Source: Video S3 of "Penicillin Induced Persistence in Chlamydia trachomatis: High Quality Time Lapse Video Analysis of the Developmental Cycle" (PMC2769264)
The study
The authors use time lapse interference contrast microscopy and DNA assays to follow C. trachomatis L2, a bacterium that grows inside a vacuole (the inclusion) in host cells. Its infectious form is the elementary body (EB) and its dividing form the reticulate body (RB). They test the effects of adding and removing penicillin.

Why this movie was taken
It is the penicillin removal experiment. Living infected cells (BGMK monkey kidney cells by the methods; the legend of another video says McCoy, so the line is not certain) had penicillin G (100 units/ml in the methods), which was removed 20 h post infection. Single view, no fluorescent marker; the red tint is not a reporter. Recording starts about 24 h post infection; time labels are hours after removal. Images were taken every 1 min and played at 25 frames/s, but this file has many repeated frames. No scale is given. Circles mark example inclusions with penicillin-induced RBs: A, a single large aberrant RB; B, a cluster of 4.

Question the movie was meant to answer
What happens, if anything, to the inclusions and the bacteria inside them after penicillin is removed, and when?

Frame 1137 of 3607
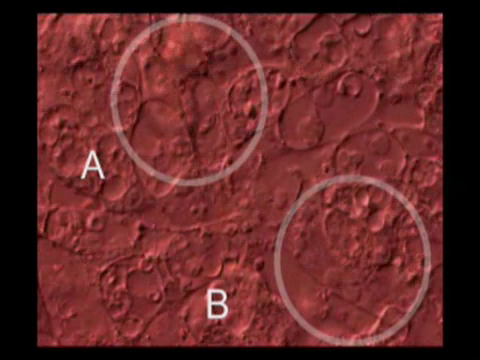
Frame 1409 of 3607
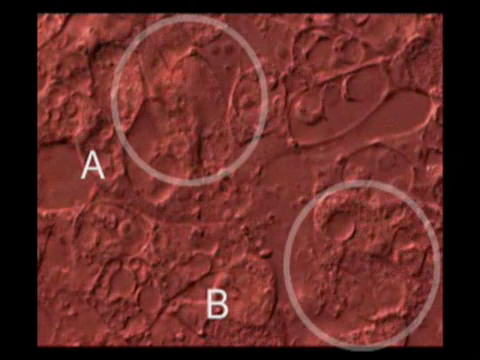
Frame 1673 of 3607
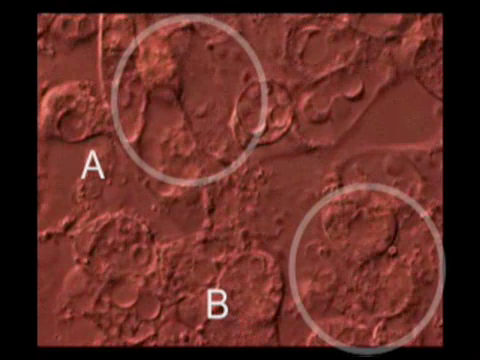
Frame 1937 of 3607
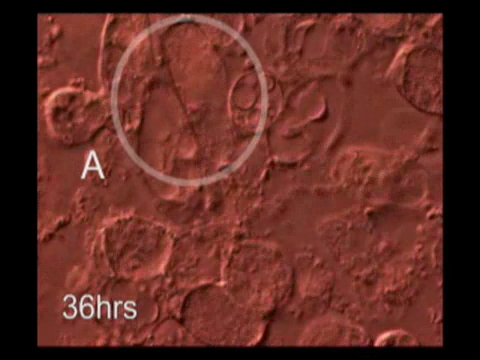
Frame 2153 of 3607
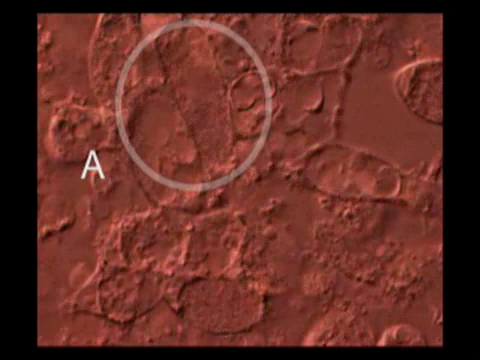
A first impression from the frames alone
Two large aberrant RBs start apart and come together, the reverse order from stalled division. Seen: at 1240 two large bodies lie well apart in a clear lumen. Through 1343-1445 they remain distinguishable. From 1548 they look joined by a curved bridge and stay paired until the inclusion is lost. Inference: this order argues against the summary's stalled division idea and favours contact, adhesion, overlap, or even merging of two aberrant RBs. Overlap or contact is the cautious reading, but hours of stable pairing suggest they may stick to each other or share an attachment site.

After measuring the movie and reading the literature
A hidden third body mimics a bacterial bridge
In one vacuole, two penicillin-swollen Chlamydia do end up closer together, but the "bridge" that seemed to join them is best read as the edge of a third, fainter body lying between them, so the movie gives no real evidence that they stick together or merge.

Penicillin stops Chlamydia from dividing, so a few swollen reticulate bodies (RBs) sit in a mostly clear inclusion. The first reader saw, in one unmarked inclusion beside circle A, two such bodies that start apart, become joined by a curved bridge and stay paired, and suggested adhesion or merging.

First, what could not be shown. An automatic track of the third body described below failed: forward and backward tracks agree in only 9 of 65 frames. Its identity through frames 1366-1450 rests on the eye. Depth and attachment cannot be tested in one focal plane.

The approach is there. Circle fits, started from hand-placed seeds, put U (upper right) and L (lower left) 56-66 px apart in 14 of 14 frames from 1142 to 1520 and 24-33 px apart in 10 of 10 from 1856 to 2304, without stage jumps. But there are at least three bodies. A faint disc, M, is visible by about 988-1086. Its outline beats a patch of empty lumen, searched equally hard, in 15 of 16 frames, and its interior is darker in 16 of 16. It lies up-left of the U-L line, then between U and L, then below. The "bridge" looks like M's rim. At 1548, when the pair was said to be joined, U and L were still 26 px apart, edge to edge. They reach each other only at about 1898-1940, roughly 35-36 h by the labels.

By 2332 the inclusion's long axis has fallen from 107 to 76 px, which should crowd the bodies. That is not the whole cause: U was already closer at 1674-1800 while the axis was about 115 px (1751). That step comes with a change in U's shading, so rotation of a cup-shaped body or a depth change may contribute; the paper used autofocus.

Packing is ordinary. In S2, with drug kept on, one followed inclusion goes from spaced to packed RBs, and Figs 1D and 3D show touching bodies. The paper reports up to four aberrant RBs per inclusion, staying until cell death. Fig 4, its only figure with removal data, is population qPCR.

Merging is unlikely, since outlines and a notch remain at 2290-2332. Adhesion is possible but untested. The oval could still be a nucleus with nucleoli; crescent-shaped bodies argue against it.

Verdict for this one inclusion: late closeness real, bridge probably a third body, adhesion or merging not supported, low interest.

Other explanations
1. Adhesion or a shared attachment site, about 10%. For: U and L are at about zero edge gap in 9 of 9 fitted frames 1898-2304 (roughly 35 to 42 h). Against: the inclusion is small by then, RBs pack in S2 too, and nothing tests a bond.
2. Merging of U and L, about 2%. Against: two outlines and a notch at 2290-2332; no single larger body forms.
3. Stalled or reversed division, about 3%. Large crescent-shaped bodies are present in this region from the first hours, but tracking them to U and L is not secure, so ancestry stays open. The order seen here neither proves nor disproves an older common origin.
4. The oval is a host nucleus with nucleoli, about 10%. For: smooth oval; M looks nucleolus-like; Fig 3D shows nuclei with round nucleoli. Against: U and L have strong rims and crescent shapes are seen in this area early; the paper reports crescent-shaped aberrant RBs.

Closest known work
Nearest, opened: PMC2769264 (source). Same: several aberrant RBs clustered in one inclusion, touching, kept until cell death. Left as new: only that in one unmarked inclusion U-L distance falls after removal, a slight qualification of "relatively immobile". Also opened by keyword: PMC10972484 (review of aberrant bodies; hits for fusion, cluster, attach, contact concern endosomes or iron-sulphur clusters) and PMC7022761 (Waddlia; returned passages are about division block, not contact or merging). Not opened, abstract openings only: PMC7387471, PMC3866801, PMC3990100. Six searches returned no title or opening about aberrant RBs merging or adhering.

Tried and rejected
Joined pair from 1548: rejected, U-L edge gap 26 px with M between. Drift or splice: no shifts above 1.5 px between 1100 and 2420. Whole-field focus jump at 1646-1674: no large sharpness step there, though local depth change is not excluded. Automatic tracking of M: failed as a continuity test, 9 of 65 frames agree. Ancestry by tracking to frame 8: not secure through 300-900. Measurements against my reading: M loses or nearly ties its control at 1604 and at 1646 and 1674; M fit wrong at 1898; the approach precedes most of the shortening.

